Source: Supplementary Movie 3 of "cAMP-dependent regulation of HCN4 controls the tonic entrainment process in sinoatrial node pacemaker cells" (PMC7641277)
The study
HCN4 is the main pacemaker channel of the sinoatrial node (SAN), and cAMP binding increases its activity. The authors ask what this regulation does for heart rhythm, using knockin mice with cAMP-insensitive HCN4 (HCN4FEA) and TAT-TRIP8bnano, a cell-permeable peptide that binds the channel's cAMP-binding domain and blocks its regulation by cAMP.

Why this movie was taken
It is the acute-block condition, to set beside untreated wild-type and HCN4FEA tissue. It shows an intact SAN explant from a 12-week-old female wild-type mouse, 30 min after adding 15 µM TAT-TRIP8bnano. Green is the calcium dye Fluo-4 (brighter when calcium rises). Blebbistatin was present; the bath was at 28 °C. Single-panel 2D laser scanning confocal movie, 20x water lens; fields were recorded for 10 s at 28 frames/s. No clock or scale bar is visible; the playback speed of this file is not stated.

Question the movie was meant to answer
How do calcium signals behave, in space and time, in cells of the intact node when cAMP regulation of HCN channels is acutely blocked?

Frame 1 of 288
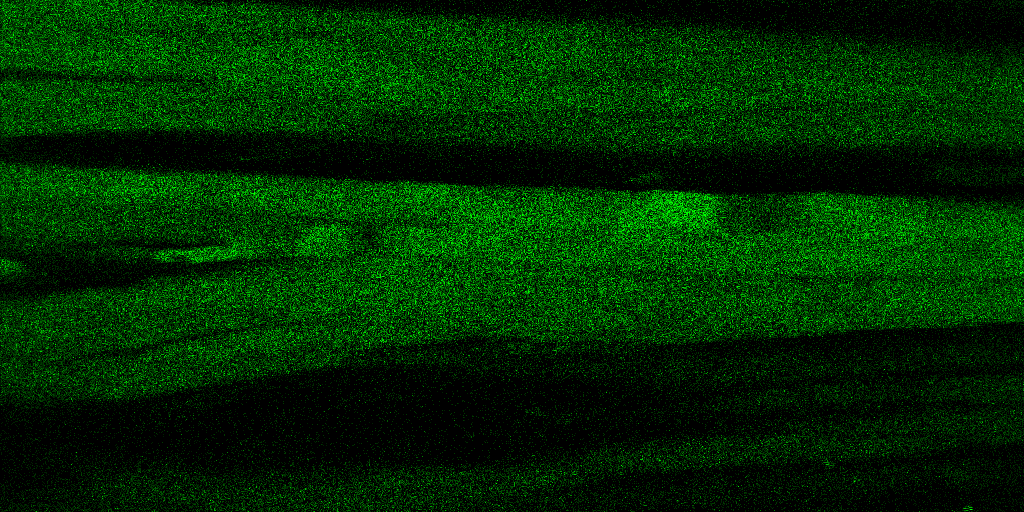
The sinoatrial node's pacemaker cells lie here as long, parallel strands separated by dark clefts, probably connective tissue or cells out of focus or poorly loaded with dye. Each cell normally depolarises by itself between beats: HCN4 carries inward current, and calcium released from the sarcoplasmic reticulum through ryanodine receptors drives more inward current via sodium-calcium exchange. At threshold, L-type calcium channels open and trigger a cell-wide calcium transient, and gap junctions let neighbours pull one another into a shared rhythm. cAMP makes HCN4 open more readily. TAT-TRIP8bnano should remove that help while leaving the channel itself in place, so the test is whether cells keep firing together, or whether some fall silent and release calcium locally instead. Blebbistatin blocks myosin, so calcium cycling can be watched without contraction.

Fluo-4 signal is moderate and fairly even along the upper and middle strands, and weak in the lower ones. One frame cannot say whether this is resting calcium or part of a transient, since dye loading and depth also set brightness. A few short segments of the middle strand are brighter than their surroundings, one beside a darker patch; these could be local calcium release or uneven dye, and only their change over time will tell.

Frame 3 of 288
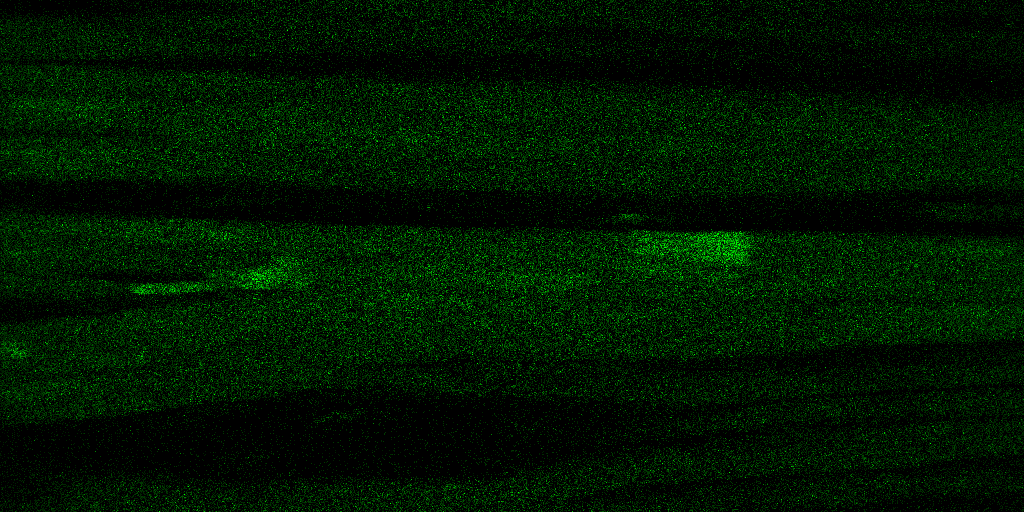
The strands are recovering together from a shared calcium rise: Fluo-4 falls across the upper and middle strands at once, mostly within one frame and a little further by the next. The even signal in frame 1 therefore probably belonged to a synchronous transient rather than resting calcium. SERCA and sodium-calcium exchange would normally clear that calcium. The tissue also shifts sideways to its long axis, probably residual contraction or relaxation under blebbistatin, and a focus change could exaggerate the drop.

A few segments do not follow. Measured against a small fleck in the neighbouring cleft, the bright segment at the edge of the middle strand stays bright while its front creeps into the formerly dark patch. This suggests a slow calcium wave, ryanodine receptors recruiting their neighbours along one cell. That cell may not have fired with the others, so its stores could still release. A second, smaller bright segment may be shifting the opposite way, less certainly.

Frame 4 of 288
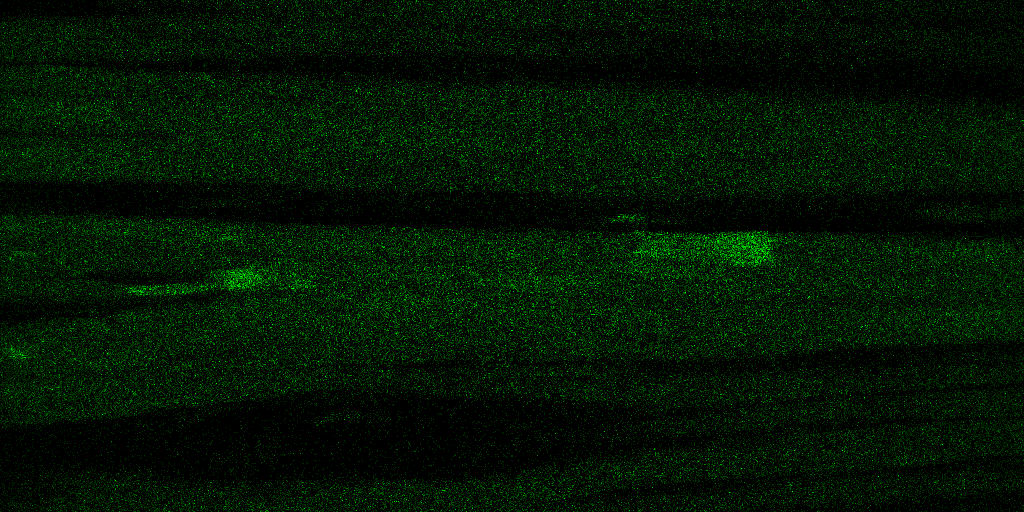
Two calcium waves are now travelling through separate cells while the surrounding strands stay at their low, recovered level. In the cell at the edge of the middle strand, the sharp Fluo-4 front advances again along the cell's long axis while the fleck in the cleft hardly moves, so tissue shift cannot explain it. Behind the front the signal has dimmed but not fully cleared. That profile fits regenerative release: calcium diffusing forward probably opens the next ryanodine receptors, while SERCA refills the stores behind and recently opened release sites recover.

The second bright segment, beside the tapered cleft, now clearly moves the opposite way and dims where it came from, which firms up the earlier tentative reading. Opposite directions suggest each cell has its own start site rather than a shared electrical trigger. The first wave keeps a narrow width with little sideways spread, as expected if it is confined to one cell. Whether these cells skip the next shared transient remains to be seen.

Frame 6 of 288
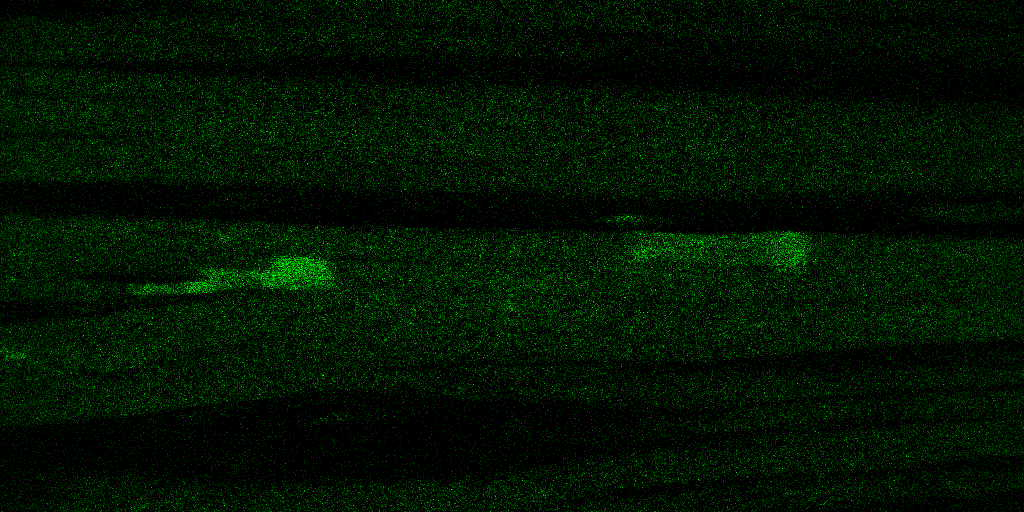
The cell beside the tapered cleft now releases calcium a second time while its first wave is still running. The first wave carries on into the narrow tapered end, but Fluo-4 also rises just behind it, where there was only a faint patch, growing within two frames into the brightest and broadest signal in the field. I earlier read that patch as a fading wake; it was probably at least partly the start of this new release. Store refilling within so few frames would be fast, so an unreleased part of the same cell, or an overlapping neighbour, may be firing instead.

In the edge cell, the front advances at a nearly steady pace, as expected of regenerative release, while its wake stays slightly raised, so clearance lags behind. The front looks a little dimmer, perhaps from a smaller store ahead. The surrounding strands stay low: these cells release calcium between shared transients without recruiting their neighbours.

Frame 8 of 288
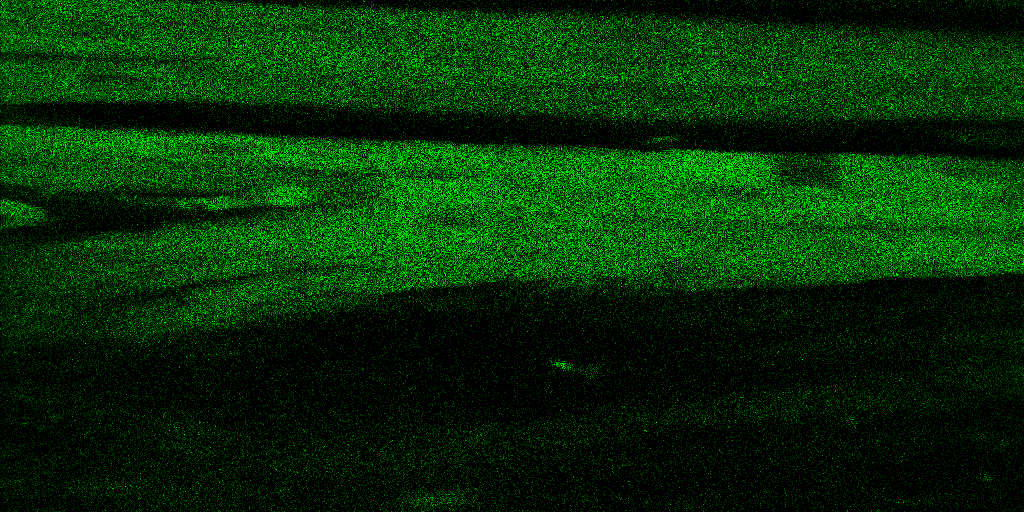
The network fires its next shared calcium transient. Fluo-4 rises across the middle strand within one frame and is high in the upper strand by the next. Near-synchronous upstrokes like this usually reflect action potentials opening L-type channels in coupled cells. The middle-before-upper order could be conduction, or just a line scan catching the onset partway. The tissue then shifts sideways, probably from residual contraction, so dimming of the lower strands may partly be lost focus.

The wave cells still do not join evenly. In the edge cell a new bright segment begins near the cleft fleck with the upstroke and lengthens over the next frame, but the stretch that the old front had reached two frames earlier stays dark, at about half its neighbours' signal. Its release sites or stores have probably not recovered. The dark patch in frame 1 may have had the same cause, so the wave that followed could have been the slow continuation of a beat that fired only part of this cell, rather than a release independent of the beat. Beside the tapered cleft, the tissue into which the second release had just spread also stays dim while neighbours rise, which fits the same explanation.

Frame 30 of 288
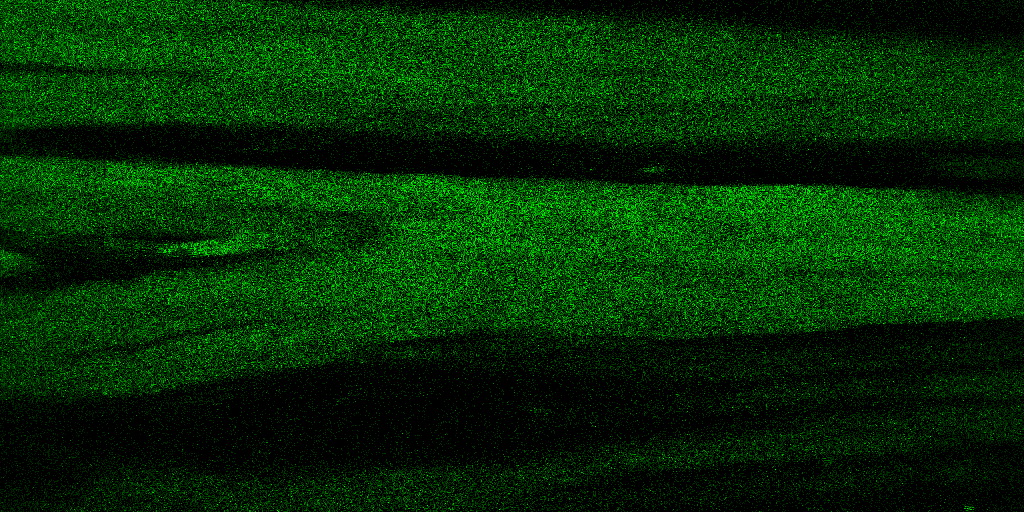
The node keeps firing shared transients about every seven frames, and in every recovery since frame 8 the same two cells have released calcium locally. Beside the tapered cleft, release begins about four frames after each upstroke (frames 11, 18 and 25) at nearly the same place and spreads both ways along the cell, dimming at its centre, as a single ryanodine-receptor start site would produce. In the edge cell, release starts at the cleft fleck one to two frames before each upstroke and spreads one way. Not every wave is therefore set off directly by a beat: these begin after Fluo-4 has fallen.

In the present transient, tissue where the tapered cell's wave had just run stays dim while its neighbours are bright, darkest near where that front had got to, probably because release sites or stores there are still recovering. The edge cell, whose wave had covered less of it, lights up almost evenly with its neighbours, so its failure in frame 8 was not permanent. Whether late release helps trigger the beat is unclear: no neighbour visibly follows either wave.

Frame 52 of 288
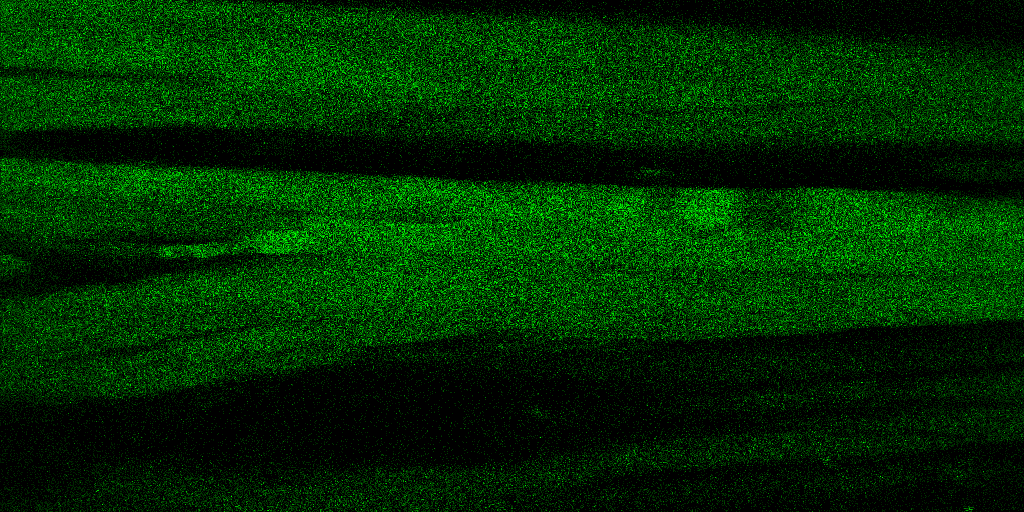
The node still beats as a network, every six and a half to eight frames, while the edge cell's calcium wave starts earlier before each beat. Release at the cleft fleck led the upstroke by about two frames near frame 34, then by three and a half (frame 40) and four (frame 47), and each wave ran further along the cell before the shared transient swept the field. Such a recurring start point suggests a site of overloaded store or sensitive ryanodine receptors.

In the present transient, the stretch this wave crossed last stays at about half its neighbours' signal, while a stretch it crossed earlier is bright. Stores or release sites there have probably had too little time to recover. This supports the reading from frame 8: a dark patch marks tissue still recovering from a wave, which misses the beat and may be able to release soon after.

Beside the tapered cleft, two more waves spread both ways (frames 33–35 and 39–43). After the next beat the release ran only into the narrow end, then restarted behind itself just before the present beat. Tissue that failed in frame 30 now joins in, so failure varies from beat to beat with where the last wave ran. Without untreated tissue, none of this can be pinned on lost cAMP regulation.

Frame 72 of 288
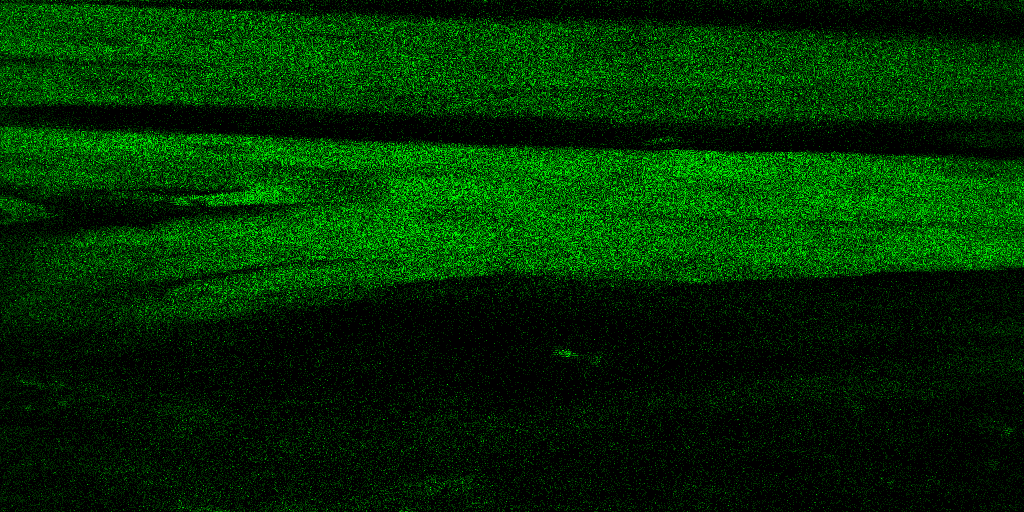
The node is still beating as a network about every seven frames (six to seven and a half), roughly four times a second. After the last beat the edge cell's wave carried on: from frames 53 to 57 a sharp front left the bright part of the cell and travelled into the stretch that had just missed that beat. Tissue that fails to release with a beat can thus recover within a few frames and be invaded by a wave. In the following transient, the place that front had reached stayed dark in turn. After that no wave travelled in this cell. Fluo-4 lingered beside the fleck and faded nearly in place, and the cell joined the next two transients almost evenly.

Beside the tapered cleft, small releases appeared just before the beats near frames 58 and 64. Before the current beat a compact release started earlier, about three frames ahead, and roughly doubled in length in one frame. In the transient that follows, a dark, sharp-edged stretch roughly marks where that wave ran; the same tissue was bright one beat earlier. Together these support the view that a late wave leaves stores or ryanodine receptors unready for the next beat. The upstroke does not visibly radiate from the wave, so the wave probably does not pace the tissue here.

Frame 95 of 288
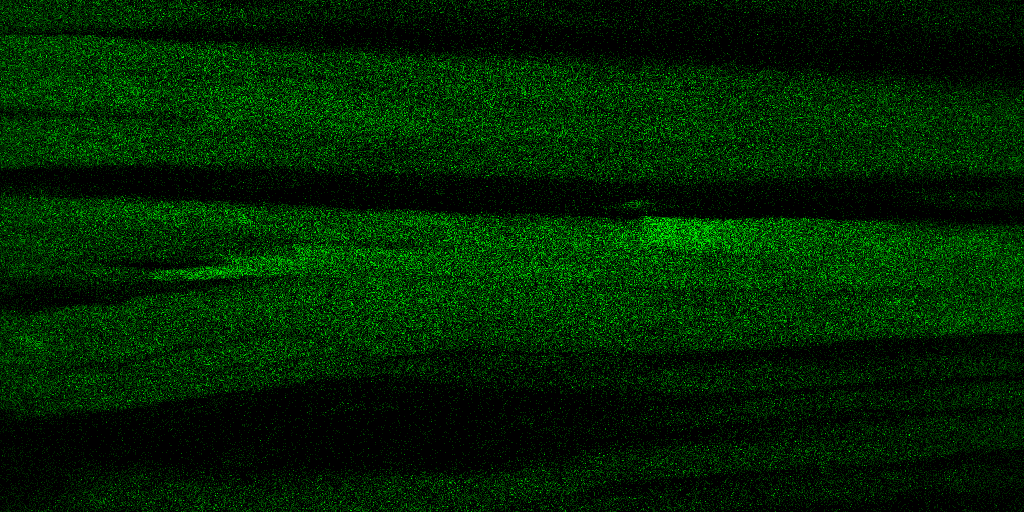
The node keeps its rhythm, and its tapered cell now tests the idea that late waves cause patchy firing. Two more waves started at the usual site beside the tapered cleft (frames 75–78 and 82–86) and spread both ways; the second split into two separate fronts, one running into the narrow end and one away from it. The first left a long dim track in the next transient. The second began one frame sooner after its upstroke and ran longer, and the transient that followed left only a small dark gap just beyond where its outgoing front had been, while tissue crossed earlier was bright again. During the next recovery no clear new wave formed, only a faint, stationary remnant, and the current beat fills the former gap. This graded recovery is what release sites or stores needing a few frames to recover would give.

The edge cell mostly keeps a faintly raised stretch beside the fleck between beats. A short release started there about a frame before the beat at frame 87 without leaving a gap. After the current upstroke that stretch stands out sharply while neighbours decline, suggesting extra release or slow clearance confined to one cell, with its straight margin probably the cell's end.

The upstroke first appears in the lower part of the middle strand and the strands below it, before the upper strand. In other beats the split falls elsewhere, as expected of a scan catching the onset partway, so frame 8's apparent order need not be conduction.

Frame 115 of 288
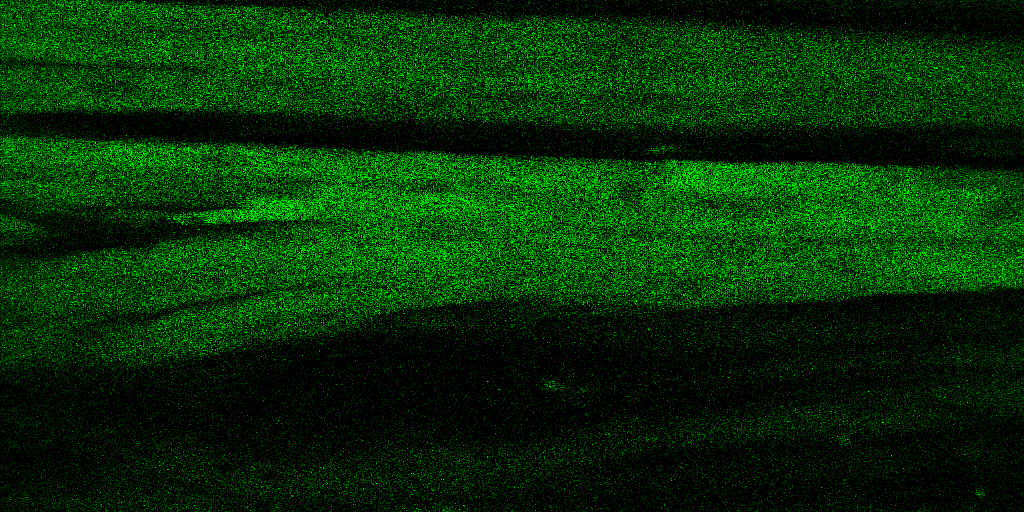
The node still beats as one network, but this latest beat came early: about six frames separate the last two upstrokes, against roughly seven before. One short interval cannot show that the rhythm has changed.

Beside the tapered cleft, a compact calcium release began only a frame or so before the first of these upstrokes, and Fluo-4 then filled that tissue without a clear dark gap. This need not contradict the idea that late waves make their track fail: the release was small, and its calcium had little time to clear, so the tissue could look bright whether or not it fired again. During the next recovery, the same spot showed only a faint, small glow, probably a weaker release at a recurring start site, and again joined the beat.

The edge cell again held calcium beside the fleck after its neighbours fell, fading in place without a clear wave. It joins the current transient, but a small neighbouring pocket stays dark, possibly from incomplete recovery or a focus change.

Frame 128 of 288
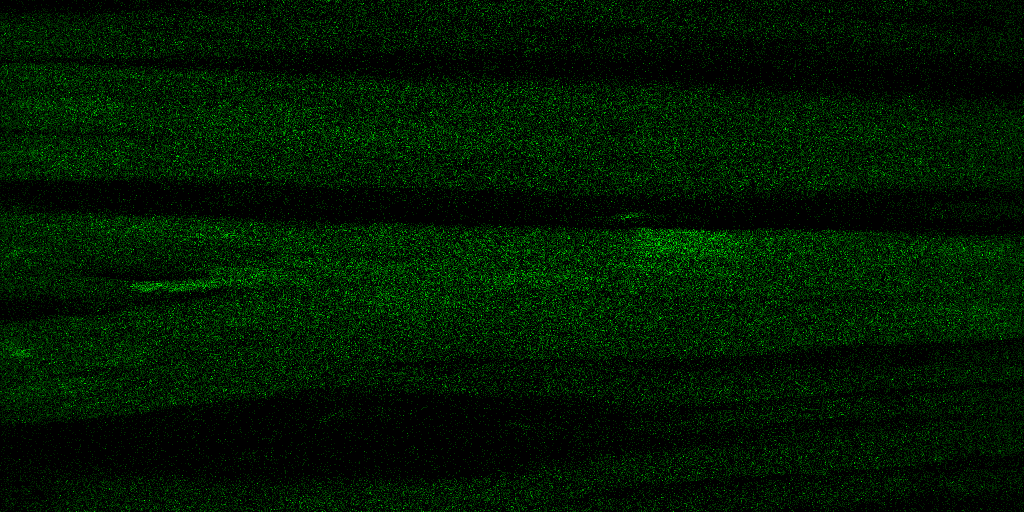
The node now beats slightly faster and still as one network. Strand-wide Fluo-4 transients come about six frames apart, and counting back to frame 115 gives five to six, so that early beat looks like part of a quickening rather than a single short interval. Acute loss of cAMP regulation has not stopped coupled firing here, though the cause of this drift is unknown.

The upstroke starts unevenly: in its first frame the middle strand is mottled with dim streaks, and one frame later it is nearly uniform. Release probably begins at slightly different moments in different cells or sites before calcium evens out.

Both irregular cells show little spread. The edge cell twice outlasts its neighbours beside the fleck, its signal shrinking in place, then joins the beat; the small dark pocket has filled. The tapered end keeps a stationary remnant, with one tiny release just before the upstroke and no obvious gap afterwards. Shorter diastole may leave less time for waves to develop.

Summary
Pacemaker cells in the node fire as a coupled network throughout the movie (288 frames, about 10 s at 28 frames/s). Action potentials probably open L-type channels and release stored calcium across each strand, then SERCA and sodium-calcium exchange lower it again. Shared Fluo-4 transients rose within one to two frames. They came about every seven frames at first (four per second), irregularly every four and a half to eight frames between frames 109 and 188, then steadily every seven and a half. The tissue shifted with each beat, probably from residual contraction.

Two cells also released calcium locally between beats. Beside the tapered cleft, waves began at one site, usually about four frames after the upstroke, and spread both ways along the cell in most cycles up to frame 86. In the edge cell, waves ran one way from beside the cleft fleck; some began during diastole (frames 13, 20, 27, 34, 40, 47), others continued from a beat that had fired only part of the cell (frames 53–57). Stretches crossed late by a wave often stayed dark in the next transient, then recovered. Both cells showed little spread from about frame 87 to 137, but waves returned in both afterwards and recurred, with gaps, to the end.

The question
The movie answers this partly. With cAMP regulation blocked, most resolved cells still produced synchronous, strand-wide transients. Two added local waves during diastole and failed in patches at some beats (frames 8, 30, 52, 59, 72, 80). These waves visibly recruited no neighbours. Small, brief spots also appeared elsewhere in the strands just before some beats (frames 28, 50, 86, 143). Isolated wild-type pacemaker cells can be put into a non-firing mode lasting up to a minute by this peptide (PMC8191466). Here I saw no clearly resolved cell stay silent throughout; the two wave cells alternate between partial and full participation, though the dim lower strands are hard to judge.

In the untreated wild-type movie of the same paper, transients came every seven to eight frames without interruption, and the same measurement that found these waves found no comparable diastolic release, although some patches stayed dimmer during beats there too. The HCN4FEA movie showed diastolic local releases and slower beats. This fits an effect of lost cAMP regulation, but with one field each, and no recording of this field before the peptide, it cannot prove one.

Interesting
1. Late waves may leave their track unready for the next beat, through depleted stores or refractory ryanodine receptors. Fairly sure of the link: in the tapered cell, longer waves went with darker gaps in the next beat over the whole movie (correlation −0.75), and gaps sat near the last position of the front. Not sure of the cause. A store calcium indicator with a voltage dye would separate failed release from failed excitation.

2. Waves restart near the same places, suggesting sensitive ryanodine receptors, an overloaded store or a cell end. Recurrence is sure, the cause is not. Staining ryanodine receptors and cell borders, and lowering receptor opening with low-dose tetracaine, would help.

3. Short intervals may suppress waves. In the tapered cell an extended wave developed in 1 of 10 intervals shorter than about six frames, against 21 of 31 longer ones, probably because diastole ended before a wave could start or spread. It cannot be the whole cause: waves were already absent over long intervals in frames 87–107. Moderate confidence. Pacing the tissue at fixed rates, with and without peptide, would test it.

